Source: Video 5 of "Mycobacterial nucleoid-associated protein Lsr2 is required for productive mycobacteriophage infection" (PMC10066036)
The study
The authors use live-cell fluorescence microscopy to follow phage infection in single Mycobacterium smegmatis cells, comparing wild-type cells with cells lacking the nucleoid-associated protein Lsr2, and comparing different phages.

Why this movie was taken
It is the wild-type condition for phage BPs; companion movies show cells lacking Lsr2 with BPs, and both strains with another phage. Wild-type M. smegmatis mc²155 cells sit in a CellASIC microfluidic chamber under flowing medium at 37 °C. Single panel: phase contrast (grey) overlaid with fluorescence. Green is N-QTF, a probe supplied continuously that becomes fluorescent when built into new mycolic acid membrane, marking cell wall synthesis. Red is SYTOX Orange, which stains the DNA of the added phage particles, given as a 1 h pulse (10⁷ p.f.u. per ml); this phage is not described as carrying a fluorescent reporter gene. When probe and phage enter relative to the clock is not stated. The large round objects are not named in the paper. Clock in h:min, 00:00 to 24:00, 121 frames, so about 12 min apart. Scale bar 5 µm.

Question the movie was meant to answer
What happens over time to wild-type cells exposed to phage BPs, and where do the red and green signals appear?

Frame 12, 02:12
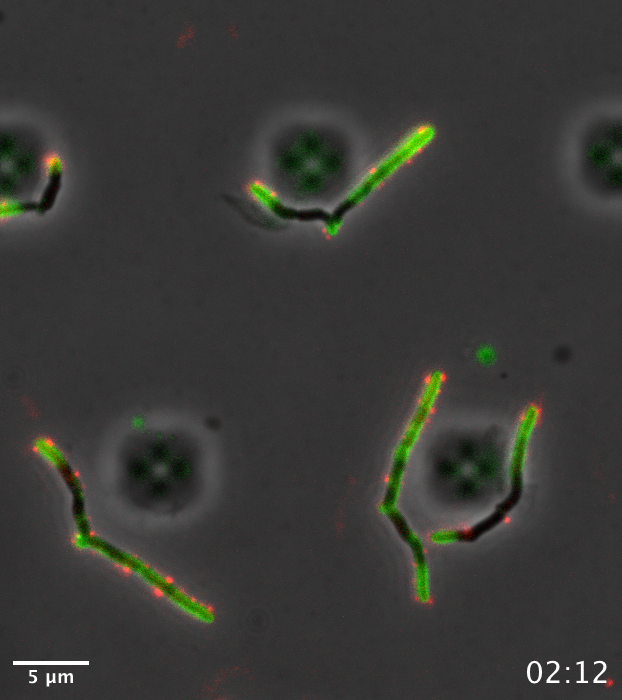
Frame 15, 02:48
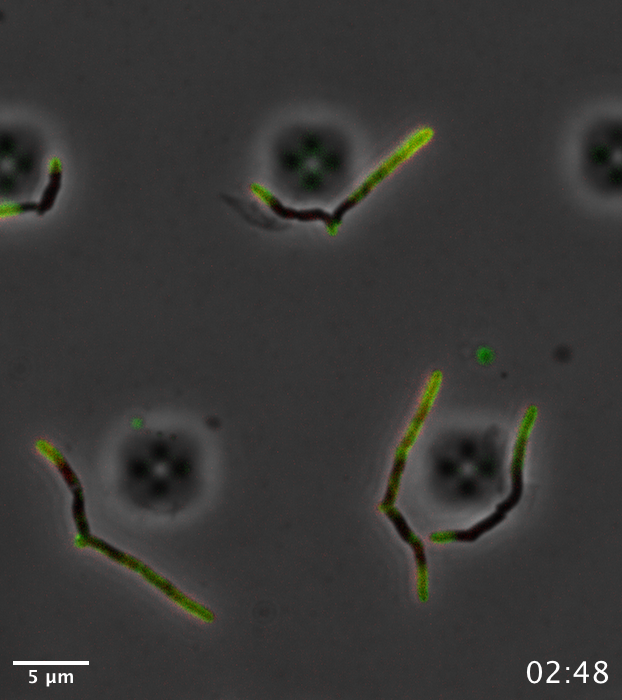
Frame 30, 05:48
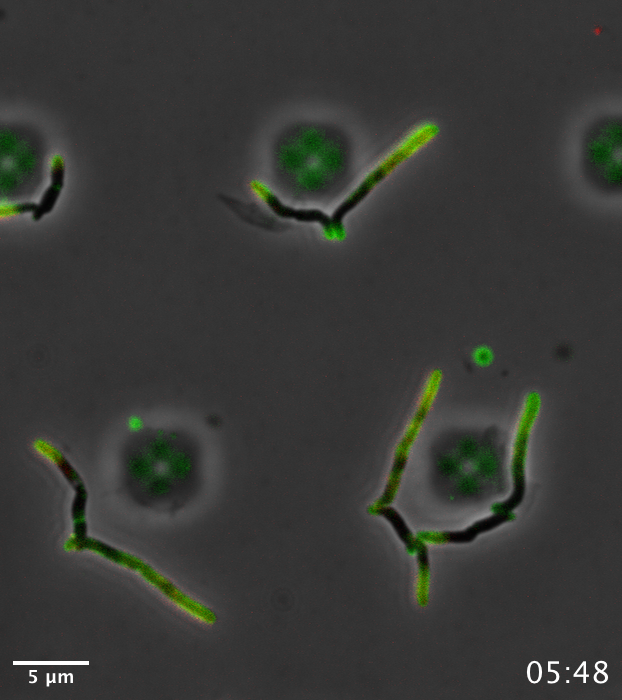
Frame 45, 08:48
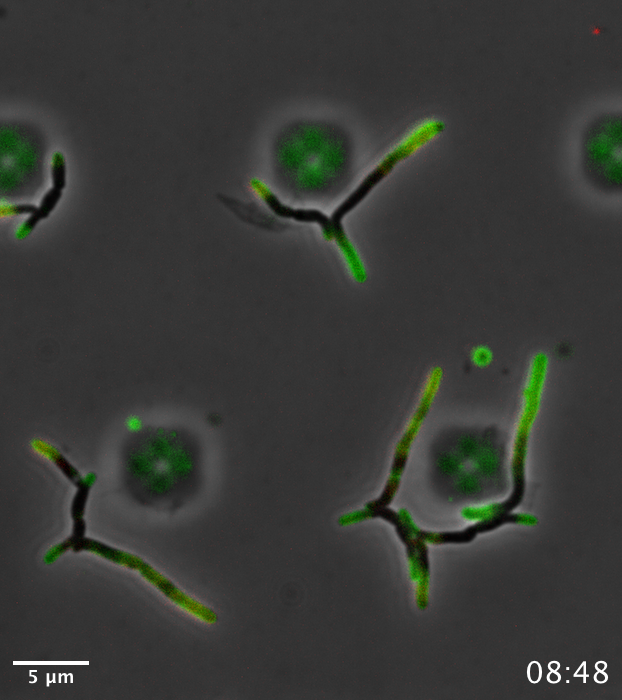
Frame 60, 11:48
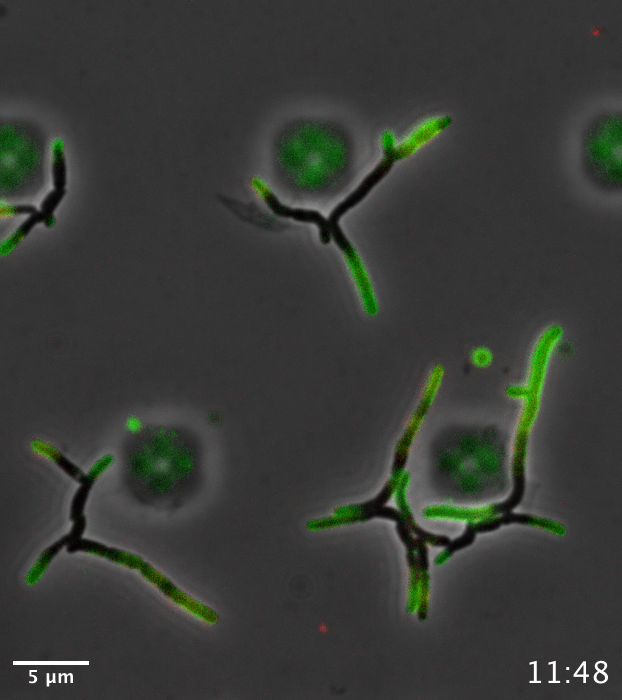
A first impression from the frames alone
Phage puncta on an old pole do not predict its growth arrest, whereas diffuse SYTOX haze does. Frames: at 02:00-02:12 the curved cell's upper old pole carries a clear cluster of SYTOX-stained puncta, yet it keeps little haze and is the fastest old pole to regrow. The neighbouring upper arm, also punctate, keeps the haze and hardly advances for hours. Inference: the old-pole arrest may follow local dye uptake or envelope damage, not the number of attached phages. Known: SYTOX dyes normally enter only cells with compromised membranes.

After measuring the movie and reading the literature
Dye haze does not forecast stalled bacterial tips
When stained BPs phage reached wild-type bacteria all 9 tracked tips stopped, including the one said to have escaped, and among the 8 that could be followed neither attached dots nor the lasting red haze told which restarted, although in the lsr2 mutant more haze went weakly with less restart.

Mycobacteria lengthen at their tips. The first reader saw one phage-dotted tip, on the curved cell, with little red haze and fast growth, beside a hazed tip that stood still, and proposed that haze, not phage number, marks arrested tips.

Tests first. A causal test needs dye-only, mock-lysate or unstained-phage movies; none is listed. The predictive test could be run in two movies and gives different answers: no relation in wild type (8 tips), a negative trend in the lsr2 mutant (10 tips, rho -0.48 to -0.68, uncorrected), where puncta trend the same way.

The pair is real. The curved tip has about half its neighbour's later haze (37 vs 72) and gains 3.41 against 0.19 um between frames 15 and 45. But in wild type haze does not rank with regrowth (rho -0.10 to +0.02), and 3 of 8 tips contradict the rule: the most hazed has the second-largest regrowth; one with the curved tip's haze and the least hazed one barely grow. Small gains are within uncorrected drift (up to 0.3 um), so their order is not meaningful.

Nor did the curved tip escape. It fell from 1.38 to 0.01 um/h, and 9 of 9 tips stopped as red first appeared. In the mutant 10 of 10 were at or below 0.16 um/h. This is not shown to be general to BPs: in S11 4 of 4 usable tips paused briefly and grew again during the pulse. Nor is it exclusive: with Fionnbharth tips slow on average and 3 of 15 nearly stop.

Haze begins with the pulse and outlasts the puncta. It follows earlier N-QTF brightness closely in wild type (r=0.93) and less in the mutant (r=0.59, p=0.07). Little red before the pulse at similar green, and lingering red in S11 without N-QTF, argue against bleed-through as the main source. That haze is dye or phage DNA loaded at recent wall is inference; whether it signals membrane damage is untested. In one arm red fills a stretch without green, which fits entry into the cell.

The paper, the only one opened, shows phage binding at new wall but no stop, restart or haze in the passages and figures seen. Six abstract searches found no match.

Verdict: a real pair, a rule not supported. The stop of tips at the BPs pulse is seen; its cause, and whether BPs itself is responsible, is untested.

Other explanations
A. Dye uptake or envelope damage sets restart (first reader). For: S4 rho -0.62/-0.68 (p 0.05/0.03, uncorrected); S5 haze/G8 rho -0.64, p=0.09; red without green in one arm (LL_up, frame 9, R 18 with G 0). Against: initial stop in 9 of 9 S5 poles whatever the haze; S5 haze rho about 0; 3 of 8 counterexamples. About 25%.

B. Phage number sets restart. S5 rho -0.05 to -0.24, S4 -0.28 to -0.45, none significant; detections miss out-of-focus and clumped particles. Not excluded. About 10%.

C. Haze is green bleed-through. Against: the brightest pole had R 1, 4, 10 at G 168-185 before the pulse, then R 87 at G 162; S11 lacks N-QTF. For: R was already rising over frames 6-8, and new wall made after the pulse has R/G about 0.1-0.3. Partial contribution possible; 5% as main cause.

D. Growth dilutes the label. The curved pole's haze is already lower at frame 18 after only +0.2 um, so not the whole story.

E. Cause of the stop: free SYTOX, lysate components, BPs adsorption, or pulse loading. Not separable here.

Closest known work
PMC10066036 (OPENED; the only paper opened, and the nearest known): same movies; shows Fionnbharth binding at N-QTF-rich wall. Same: red where recent wall is. Left over: stop and restart of tips, and lasting haze, not treated in the passages read.
Seen only as search abstracts, not opened: PMC4729954 (SWU1 shuts off host processes in M. smegmatis; population RNA-seq, not tips); PMC12272876 and PMC9490103 (membrane fluidizer stress in M. smegmatis; no phage); PMC6978421 (lag then fast growth of new poles; no phage); PMC13543884 (DNA-dye-stained phage imaging in B. subtilis); PMC13420454 (antimicrobial peptides, abrupt arrest with permeabilization in E. coli). Six title/abstract searches are not an exhaustive search.

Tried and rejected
Tracking crashed in a check and returned nothing; rewritten in a check. curved_left dropped from correlations after its track jumped at a cell contact by frame 30. Bleed-through tested with pre-pulse frames and S11: rejected as main cause, not as a contribution. Cross-sections: red and green widths alike after the pulse (13-15 vs 11-14 px), so surface versus inside is unresolved. Axial profiles: red also in wall newly made by the curved pole (R 27-34, G 133-142) and less in other outgrowths (R 7-18), so confinement to old wall was rejected. In S11, T2 and UL move backwards (pushed cells) and were not counted. My first draft called drift negligible to frame 45; near the lower-left cell it is 0.3 um, as large as that cell's apparent growth.

